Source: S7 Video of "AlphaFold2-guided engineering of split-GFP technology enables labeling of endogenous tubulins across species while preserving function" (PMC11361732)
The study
The authors design a way to tag tubulin using split GFP. A short fragment (GFP11, flanked by linkers; "GFP11-i") is inserted into an internal loop of the tubulin, and it fluoresces only where the complementary fragment, GFP1-10, is also made. They test it in C. elegans, human cells and mouse oocytes.

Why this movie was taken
It is part of the test of tissue-specific labelling in the germline. The worm is a C. elegans hermaphrodite, tbb-2(gfp11-i); glh-1::t2a::gfp1-10: the endogenous β-tubulin TBB-2 carries the tag, and GFP1-10 is supplied in the germline. Green is TBB-2 (GFP11-i); magenta is histone-mCherry (chromatin). The caption gives the region as the spermatheca; the text and the matching figure concern primary spermatocytes. Single panel, spinning-disk confocal, one frame every 10 s, 187 frames, printed clock (min:s) from 00:00 to 31:00, played 200× sped up. The matching figure stills are average z-projections. No scale bar is visible in the two frames checked. The video caption does not explain the orange arrows, which are at the same positions in the first and last frames; they probably point out cells to follow.

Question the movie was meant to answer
How do the labelled tubulin and the chromatin behave over time in these living germline cells?

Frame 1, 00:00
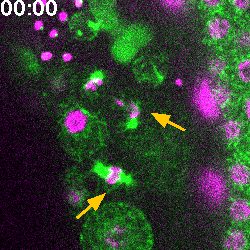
This is the sperm-producing germline of a hermaphrodite. Primary spermatocytes condense their chromosomes, build centrosome-based spindles and divide twice; in this species, the haploid spermatids are then known to bud off a residual body that keeps much of the cytoplasm, including tubulin. The tag fluoresces only where germline-supplied GFP1-10 completes it, so the movie tests whether endogenous TBB-2 reports microtubules in dividing germ cells, while histone-mCherry reports the chromosomes.

Several stages coexist. The cell at the lower arrow holds a bipolar spindle, with dense TBB-2 on both sides of a compact chromosome mass, which fits metaphase. At the upper arrow, TBB-2 lies mainly at one end of the chromatin, with a small separate chromatin piece nearby; this could be a tilted or partly out-of-plane spindle, or a division under way. A nearby cell with a round, dense nucleus and a short TBB-2 streak beside it is probably still approaching division, as is the large spermatocyte below, whose tubulin is dispersed through the cytoplasm. The tight chromatin dots are probably spermatids, some with a TBB-2 spot, and the smooth tubulin-filled bodies nearby are probably residual bodies. Along one side, less condensed germ nuclei sit in TBB-2-rich cytoplasm. The large blurred nuclei lacking comparable TBB-2 may be somatic.

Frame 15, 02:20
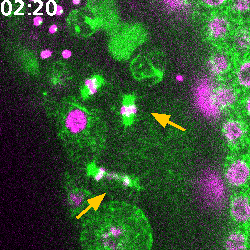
The spermatocyte at the lower arrow enters anaphase. Its chromosome mass stays at the spindle centre until about 01:10, is splitting by 01:30, and by 02:20 forms two well-separated sets near the poles. The sets separate much more than the spindle lengthens, so chromosome-to-pole shortening probably contributes most, with some pole separation. Dense TBB-2 remains poleward of the chromatin, and the dimmer far pole may be tilting out of focus. A thin trail carrying TBB-2 and weak histone signal links the sets: probably interzone microtubules with some lagging or stretched chromatin.

The upper-arrow cell was in prometaphase, rather than dividing as my earlier note allowed. Its outlying chromatin joins the main mass by 00:50 as TBB-2 becomes visible at both ends, and a compact plate forms across the spindle. This fits microtubule capture and congression, although spindle rotation may contribute. A neighbouring cell likewise comes to show two poles flanking its chromosomes. The round, dense nucleus has not started dividing.

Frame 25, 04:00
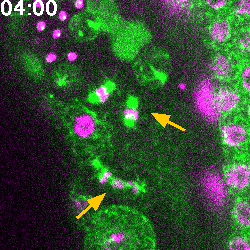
The spermatocyte at the lower arrow moves from fast chromosome separation into slow late anaphase. Its two sets gain only about a fifth in spacing over these 100 s, while the poles keep moving apart. The histone trail between them, thin and continuous at first, gathers by 04:00 into a distinct body midway. I therefore now favour real lagging chromatin over stretched strands alone. In XO males a single unpaired X lags like this, whereas in XX hermaphrodite spermatocytes the paired Xs do not, and the brief delay seen in half of them is gone by mid-anaphase (PMC7101234). Here the body already holds nearly as much histone as the better-focused set, so it probably contains more than one chromosome, and the cause is open. The spindle axis bends, and the dense TBB-2 at one pole thins and draws out away from its chromosomes, probably as polar microtubules are reorganised.

The upper-arrow cell holds its metaphase plate without splitting. Its neighbour's spindle lengthens modestly, with two dense poles now flanking a plate, so it too is at or near metaphase, although tilt could add to the apparent length. The dense round nucleus keeps its adjacent TBB-2 streak and shows no division.

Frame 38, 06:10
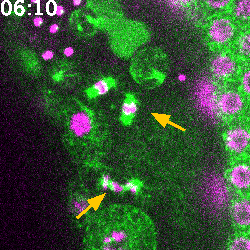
The spermatocyte at the lower arrow has stopped separating its chromosomes and is remodelling its poles. The two sets draw back together, closing by about 15% since 04:00. The drawn-out TBB-2 beyond one set dims from about 05:00 and leaves only diffuse signal by 06:10, probably as polar microtubules depolymerise or that pole leaves focus. At the opposite set, TBB-2 gathers densely around the chromatin, which could be early reorganisation for meiosis II. The lagging chromatin becomes a compact body carrying about as much histone as each set, yet joins neither. A single lagging X would not account for that, so several chromosomes have probably failed to reach a pole.

The upper-arrow cell and its neighbour remain in metaphase. The upper-arrow plate, off-centre at 04:00, sits near mid-spindle by about 05:00 while spindle length barely changes, consistent with balancing of pole-directed forces, although tilt could contribute. With a plate held for roughly five minutes, this cell is probably still waiting for the signal that releases cohesion. The round, dense nucleus still shows no division.

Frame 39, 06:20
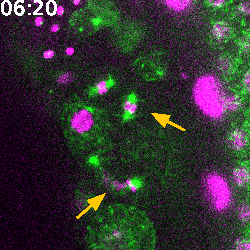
Almost everything that differs after these 10 s comes from a jump in focal plane, since unrelated cells change together; the cells themselves probably did little. The new plane does correct one point: at the lower arrow, a compact TBB-2 focus sits where only diffuse signal remained at 06:10, so that pole had mainly left focus rather than lost its microtubules. It lies well beyond its now-faint chromosome set, probably as a centrosome-centred array on a bent, tilted spindle. The opposite pole keeps dense TBB-2 against its chromosomes, and the lagging chromatin is still between the sets.

The large oval nuclei now come into sharp focus with strong histone-mCherry but no comparable TBB-2 around them. This strengthens their reading as somatic cells, which should lack germline GFP1-10 and so leave their tubulin dark.

The upper-arrow cell and its neighbour still hold chromosomes between two poles, with no anaphase. The dense round nucleus remains undivided. Dimming of the residual bodies does not indicate tubulin loss.

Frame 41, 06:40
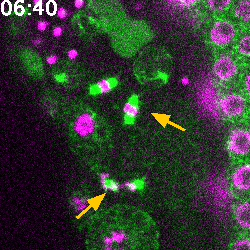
The focal plane returns at 06:40, after 06:30 looked almost the same as 06:20, so most differences show another level of the same cells rather than new behaviour. The upper-arrow cell and its neighbour still hold chromosomes between two full, dense TBB-2 half-spindles, confirming continued metaphase.

At the lower arrow, dense TBB-2 lies on the inner side of one chromosome set, whereas the focus seen at 06:20 lay beyond it. Together, the two planes suggest that TBB-2 may flank this set, as an early, tilted meiosis II spindle would, although leftover interzone microtubules could also explain the inner mass. Chromatin now wraps around that inner mass: in this plane the set continues into the lagging body, so the lagging chromosomes are probably coming under the influence of this new array. Only a weak histone spot bridges on toward the other set.

The germ nuclei along the side now show histone around a dark centre, probably chromosomes surrounding a large nucleolus in pachytene, with TBB-2 kept in the cytoplasm around them. The large spermatocyte below contains separate chromatin clumps and dispersed tubulin without a spindle, probably late prophase. The round, dense nucleus remains undivided.

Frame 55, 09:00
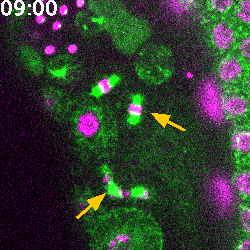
The spermatocyte at the lower arrow is probably moving from the end of meiosis I into building meiosis II spindles. One chromosome set now has TBB-2 on both sides, with dense signal toward the interzone and, from about 08:10, a narrow extension ending in a focus beyond the chromatin. At 08:30, in a slightly different plane, that focus is already a dense, rounded pole, which supports the tilted bipolar array suggested at 06:40. The lagging chromatin does not stay isolated: until about 07:40 it forms a continuous arc with this set around the inner TBB-2 mass, and by 09:00 the arc has broken into chromatin between the poles and about as much on the far side of the inner pole. That is what uncongressed chromosomes in a forming spindle would do. At the opposite set, chromatin that lay inside the dense TBB-2 now shows mainly on its outer side, through reorientation, new assembly or focal drift. Leftover interzone microtubules remain an alternative for the inner masses.

The upper-arrow cell and its neighbour remain in metaphase. Their spindles swing, the neighbour's most noticeably by 09:00, while their plates stay between the poles, probably through cortical pulling or movement of the whole cell. The round, dense nucleus remains undivided.

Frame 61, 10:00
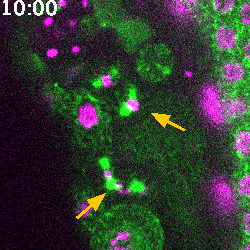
The lower-arrow cell strengthens the case for a meiosis II spindle at one chromosome set. The TBB-2 pole beyond that chromatin, glimpsed at 06:20 and 08:30, now stays dense and rounded in one plane through 10:00, so much of its apparent strengthening is probably depth rather than new assembly. With dense TBB-2 also on the inner side, the chromosomes sit between two poles of similar strength. Leftover interzone microtubules therefore explain this array less well; a separated centrosome pair probably organises it. The sister set still has TBB-2 mostly on its inner side, so its second pole is either out of plane or not yet built. The chromatin lying outside the inner pole, toward the sister, is substantial, about as much as the set between the poles, so this spindle has not finished gathering its chromosomes.

The upper-arrow cell and its neighbour stay in metaphase, without anaphase. At 10:00 their chromosomes look bunched and off-axis, but residual bodies dim and spermatid dots change at the same moment, so a focal jump is the likelier cause. It also brings back the TBB-2 streak beside the round, undivided nucleus, and shows the large spermatocyte's chromatin as several clumps, still without a spindle.

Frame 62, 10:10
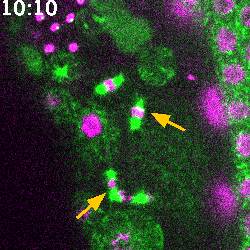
The spermatocytes are shifted together and seen at a different depth, so this 10 s step mostly corrects the view rather than showing new division. The upper-arrow cell and its neighbour again hold chromosomes squarely between two dense TBB-2 half-spindles. This confirms that the bunched, off-axis look at 10:00 came from focus, and that both remain in metaphase without anaphase.

At the lower arrow, one chromosome set still sits between two strong TBB-2 poles, supporting a meiosis II spindle. Its sister set keeps TBB-2 mainly on the inner side, now more elongated, with no clear outer pole. The chromatin between the two arrays resolves into about three pieces that together hold as much histone as the set between the poles, so several chromosomes lagged.

Near the spermatids, a star-shaped TBB-2 focus comes back into view; it was already there before the 10:00 jump. Histone appeared close to its position at 10:00, just when the focus itself was lost, so it is probably one pole or half-spindle seen nearly end-on, with its chromosomes at another depth. The round nucleus remains undivided, its TBB-2 streak again out of view.

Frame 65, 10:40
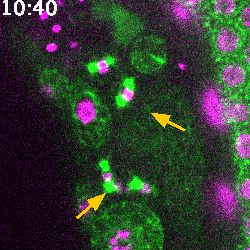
The spermatocytes are carried together between 10:30 and 10:40 without advancing in division. The upper cells move most, the lower-arrow cell less, and the large spermatocyte and side germ nuclei hardly at all, so the tissue is probably being displaced by sheath contraction or body movement. The plane shifts too: the star-shaped TBB-2 focus persists through 10:30, then vanishes as spermatid dots change, so it probably left focus rather than disassembled. The upper-arrow cell and its neighbour keep plates between two dense half-spindles, still in metaphase.

At the lower arrow, one set remains between two poles at unchanged spacing, so meiosis II anaphase has not begun. The sister set now lies clearly outside a wedge of TBB-2, with only faint tubulin beyond it. Its second pole is therefore still unproven. Several chromatin pieces remain between the arrays, most of them against the inner pole of the nearer spindle.

The round nucleus regains its TBB-2 streak and stays undivided, while the large spermatocyte shows several chromatin clumps but no spindle.

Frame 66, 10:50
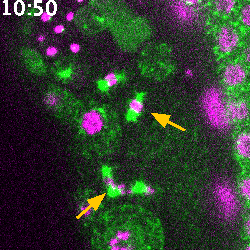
The spermatocytes are displaced together again without advancing in division, and the return of earlier structures suggests that the tissue is relaxing back after the 10:40 shift. The upper cells move most, while the large spermatocyte and side germ nuclei barely move, which fits local pushing by sheath contraction or body movement. The star-shaped TBB-2 focus reappears along with several spermatids, supporting the view that it had left focus rather than disassembled. It shows no chromatin in this plane.

The upper-arrow cell and its neighbour remain in metaphase, each with an unsplit plate and nearly unchanged pole spacing. One half-spindle dims in both cells at once, so tilt or depth explains this better than microtubule loss.

At the lower arrow, chromatin between the two poles looks drawn out and now reaches along the inner half-spindle toward the pieces lying beside that pole. Without spindle lengthening or two distinct sets, this is not anaphase II; it looks more like chromosomes strung along a spindle while some are still congressing. The sister set still lacks a clear outer pole. The round nucleus stays undivided.

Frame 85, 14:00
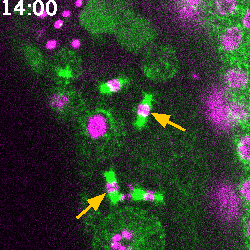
The spermatocyte at the lower arrow completes two meiosis II spindles, and the nearer one captures most of the chromatin that lagged in meiosis I. Between 10:50 and 11:30 a large chromatin piece beside the inner pole slides along the half-spindle and merges into the plate. The plate gains roughly half again as much histone while the chromatin outside falls by about half, and their total stays nearly constant, so this is real congression rather than a change of view. By 14:00 the plate is compact. Two or three small pieces stay between the spindles, in neither plate.

The sister set shows TBB-2 beyond its chromosomes at 11:20; this dims with a focal drift, then persists from 13:00. Both sets therefore sit between two poles, on strongly angled spindles, probably each organised by a separated centrosome pair. Both are probably at or near metaphase II, nearly 13 min after anaphase I began.

The upper-arrow cell keeps an unsplit plate. Its spindle looks slimmer and slightly longer, which could precede anaphase or reflect less tilt. Its neighbour also remains in metaphase. The star-shaped TBB-2 focus persists throughout, supporting a stable pole with its chromosomes out of plane. The round nucleus stays undivided.

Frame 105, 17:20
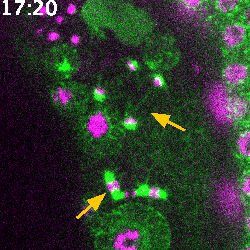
The upper-arrow cell and its neighbour finally enter anaphase, almost together. Both plates are still whole or only just loosening at 14:30, and both are splitting at 14:40. The two cells either share a cell-cycle signal or run the same clock in parallel. Such synchrony, and two spindles lying side by side as known for metaphase II in this species (PMC2720455), makes them probably sister secondary spermatocytes in meiosis II, like the lower pair, although two primary cells in step remain possible.

Separation starts fast, then slows but continues through 17:20. In the upper-arrow cell, the sets end about a quarter farther apart than its whole metaphase spindle was long, so pole separation must contribute substantially, more than I inferred for the lower cell's first division. TBB-2 half-spindles shrink into caps on the poleward side of the chromatin, fitting shortening of chromosome-to-pole microtubules. A faint interzone trail links the upper-arrow cell's sets, then fades, and no lagging chromatin is visible there.

The lower pair stays in metaphase II, with small chromatin pieces still stranded between its spindles. The round nucleus and large spermatocyte have not divided.

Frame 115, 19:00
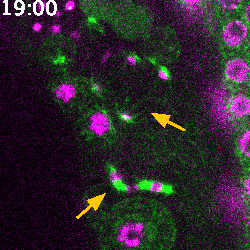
The upper-arrow cell is now in slow, late anaphase, while the lower pair holds metaphase II. The upper-arrow cell's chromosome sets keep drifting apart, gaining only about a tenth in spacing, spread over the whole interval. This fits continued pole separation after fast segregation; its neighbour gains little. TBB-2 still caps the poleward side of the sets. The weaker, thinner caps at 19:00 are not good evidence of disassembly, because TBB-2 drops across the whole frame for that one time point and the plane shifts as well: spermatids change, and a second dense, round nucleus beside the first comes into focus.

At the lower arrow, both spindles keep compact, unsplit plates, about six minutes after both bipolar arrays became clear. The spindle farther from the arrow straightens by 18:10, its two half-spindles now almost in line, probably through pole repositioning or tilt. Two small chromatin pieces remain between the spindles; unlike the larger piece taken up earlier, they show no movement toward either plate.

The large spermatocyte's chromatin clumps now form a ring around a dark centre, with no spindle. The round nucleus stays undivided.

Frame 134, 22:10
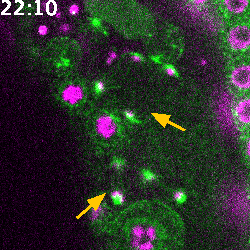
The two lower spindles, sisters from the division at the start, enter anaphase II together. Both plates are intact at 20:40 and split by 21:10, nearly 20 min after anaphase I began. Other work on male spermatocytes finds no detectable securin in meiosis II and unchanged timing when spindles are disrupted (PMC11651637), so a clock started at meiosis I, shared or run in parallel by the sisters, fits at least as well as a signal sent when the spindles are ready. In the spindle nearer the arrow, the chromosomes part first with little change in pole spacing; the poles then move apart until, by 22:10, the sets are about as far apart as the metaphase spindle was long. TBB-2 shrinks to poleward caps, fitting chromosome-to-pole shortening followed by spindle elongation. The dimmer upper sets probably lie out of focus.

Of the two small stranded pieces, one lies against the nearer spindle's inner pole and seems to remain beside that cap, so it may be inherited there without proper attachment; the other is lost from view between 20:00 and 20:30.

The synchrony supports, without proving, that the upper pair are also sister secondary spermatocytes. Their sets barely separate further and keep TBB-2 caps; spermatid budding is not resolved. The round nucleus and large spermatocyte remain undivided.

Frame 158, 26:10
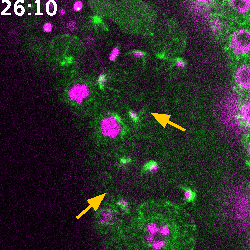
The lower pair is now in slow, late anaphase II, still pushing its chromosome sets apart. In both spindles the sets gain about a third in spacing over four minutes, most of it in the first two, far slower than the initial split. Since chromatin already lies against the poles, this probably reflects spindle elongation by interzone sliding or cortical pulling. In male spermatocytes meiosis II elongation is known to last 8–9 min (PMC7101234), so it need not be over. In the spindle farther from the arrow, TBB-2 forms dense crescents on the outer faces of both sets. The set nearest the arrow vanishes around 24:50 and returns faintly, so it left focus.

In the upper-arrow cell, about 11 min after anaphase began, the sets also drift apart by about a sixth; the neighbour's keep their spacing, so displacement of the surrounding tissue could contribute. Their TBB-2 caps become narrow and, by 26:10, weak, but two were still bright at 24:10, so disassembly is unproven. No spermatid has visibly budded, and tubulin still accompanies the chromatin.

Two round, dense nuclei remain undivided; they may be karyosome-stage spermatocytes, which in this species gather their chromosomes before meiosis I. The large spermatocyte still lacks a spindle.

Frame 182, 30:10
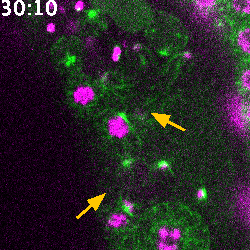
The lower pair is nearing the end of anaphase II elongation. In both spindles the chromosome sets gain only about 5–8% in spacing over these four minutes, after the earlier gain of about a third. The gap between the two sisters' neighbouring sets widens gradually too, perhaps as the daughter cells shift apart, although uneven tissue displacement could contribute. Dense TBB-2 still caps the outer faces of the chromatin, with fine microtubules curving off some caps, so polar arrays outlast segregation. The complete absence of TBB-2 at 28:00 is a one-frame loss of that channel, not disassembly.

The upper pair, several minutes ahead, has weaker caps, while thin TBB-2 fibres run through the cytoplasm between its sets. This fits microtubules leaving the poles for the future residual body, as known in this species (PMC6485759). However, chromatin there dims too, so focus explains part of the loss, and no budding is visible.

The star-shaped TBB-2 focus persists. The karyosome-like nuclei and the large spermatocyte remain undivided; a tubulin patch against one nucleus brightens slightly, probably marking its centrosomes.

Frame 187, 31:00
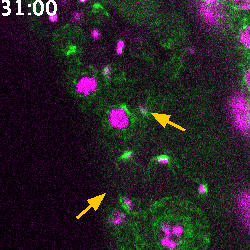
The lower pair stays late in anaphase II. Within each spindle the chromosome sets nearly keep their spacing, and the small changes in the gaps between the sisters' sets go both ways, fitting an uneven tissue shift that moves the upper cells most. TBB-2 still caps the outer faces of the chromatin. From the brightest cap, fine microtubules arch past the chromosomes toward the interzone, a route that could carry tubulin into a future residual body, though no release from the poles is visible.

In the upper pair, two inner sets come back carrying both histone and TBB-2 while the outer sets fade, and a spermatid appears nearby. This is a change of plane, so my earlier evidence for tubulin leaving those poles is weaker.

The tubulin patch on one karyosome-like nucleus keeps its length along the nuclear edge, so there is no sign that its centrosomes are separating. Neither that nucleus nor the large spermatocyte has a spindle. Recording ends with both anaphase II divisions followed, but before any visible spermatid budding.

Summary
Spermatocytes use centrosome-based spindles to divide chromosomes twice without visibly returning to interphase in between. The lower-arrow cell was in metaphase I at 00:00 and entered anaphase between 01:10 and 01:30; by 04:00 it had left a large chromatin body between its separating sets. Each set then gained its own bipolar TBB-2 array, one with a dense outer pole by 08:30, the other seen at 11:20 and steadily from 13:00, although focal shifts blur this order. Between 10:50 and 11:30 the nearer spindle drew most of the lagging chromatin into its plate. Both plates held until 20:40 and split by 21:10, so the two anaphases were about 20 min apart. Fast separation gave way to slow spindle elongation, gaining about a third by 26:10 and only 5–8% more by 30:10.

The upper-arrow cell gathered its chromosomes by 00:50 and held a plate for over 13 min. It then entered anaphase with its neighbour between 14:30 and 14:40; they are probably sister meiosis II cells. TBB-2 moved from dense half-spindles to poleward caps. Karyosome-like nuclei and the large germ cell below never built spindles. No spermatid budding was visible.

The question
The movie answers clearly for spindle assembly and segregation. Labelled TBB-2 forms half-spindles around histone-marked plates (10:40, 19:00), then poleward caps as chromosomes separate (15:10, 21:10, 31:00). One cell can be followed from metaphase I through anaphase II, so labelled tubulin joins working spindles for at least 31 min.

It answers partly on tissue specificity. Presumed somatic nuclei lack comparable surrounding TBB-2 (06:20), but their identity is inferred and no control is shown. It does not resolve tubulin's fate at spermatid budding. Focal jumps, single frames with dim or missing TBB-2 (19:00, 28:00) and saturated spindles limit intensity comparisons, and without unlabelled cells, normal timing and fidelity remain untested.

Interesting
1. In anaphase I a chromatin body holding about as much histone as each set lags, and most of it later joins one sister's plate, leaving small pieces between the spindles beyond 19:00, one of them beside a pole. Paired Xs in hermaphrodite spermatocytes do not normally lag past mid-anaphase (PMC7101234), so several chromosomes may have failed to segregate, giving unequal sisters; imaging damage or tagging could be to blame. I am confident of the lag and the late capture, but not of the chromosomes' identity. Test: LacO-marked or FISH-labelled chromosomes, with untagged and low-light controls.

2. The lower sisters enter anaphase II together although their spindles seemed to mature minutes apart, and one held stray chromatin; the upper pair is also synchronous. This fits a report that male meiosis II lacks detectable securin and keeps its timing without a normal spindle (PMC11651637): sisters may run one clock set at meiosis I, or share it through a cytoplasmic bridge. The synchrony is well supported, the staggered assembly only moderately. Test: z-stacks while damaging one spindle, photobleaching across the pair, and a separase-activity reporter.

3. TBB-2 caps persist about 10 min after anaphase II begins, and at 31:00 fine microtubules arch from one cap toward the interzone. They may be an intermediate before tubulin enters residual bodies, since microtubules are known to leave the spermatid poles for them (PMC6485759). Persistence is fairly certain; that role is a guess. Test: photoconvert cap tubulin and image in 3D through budding.

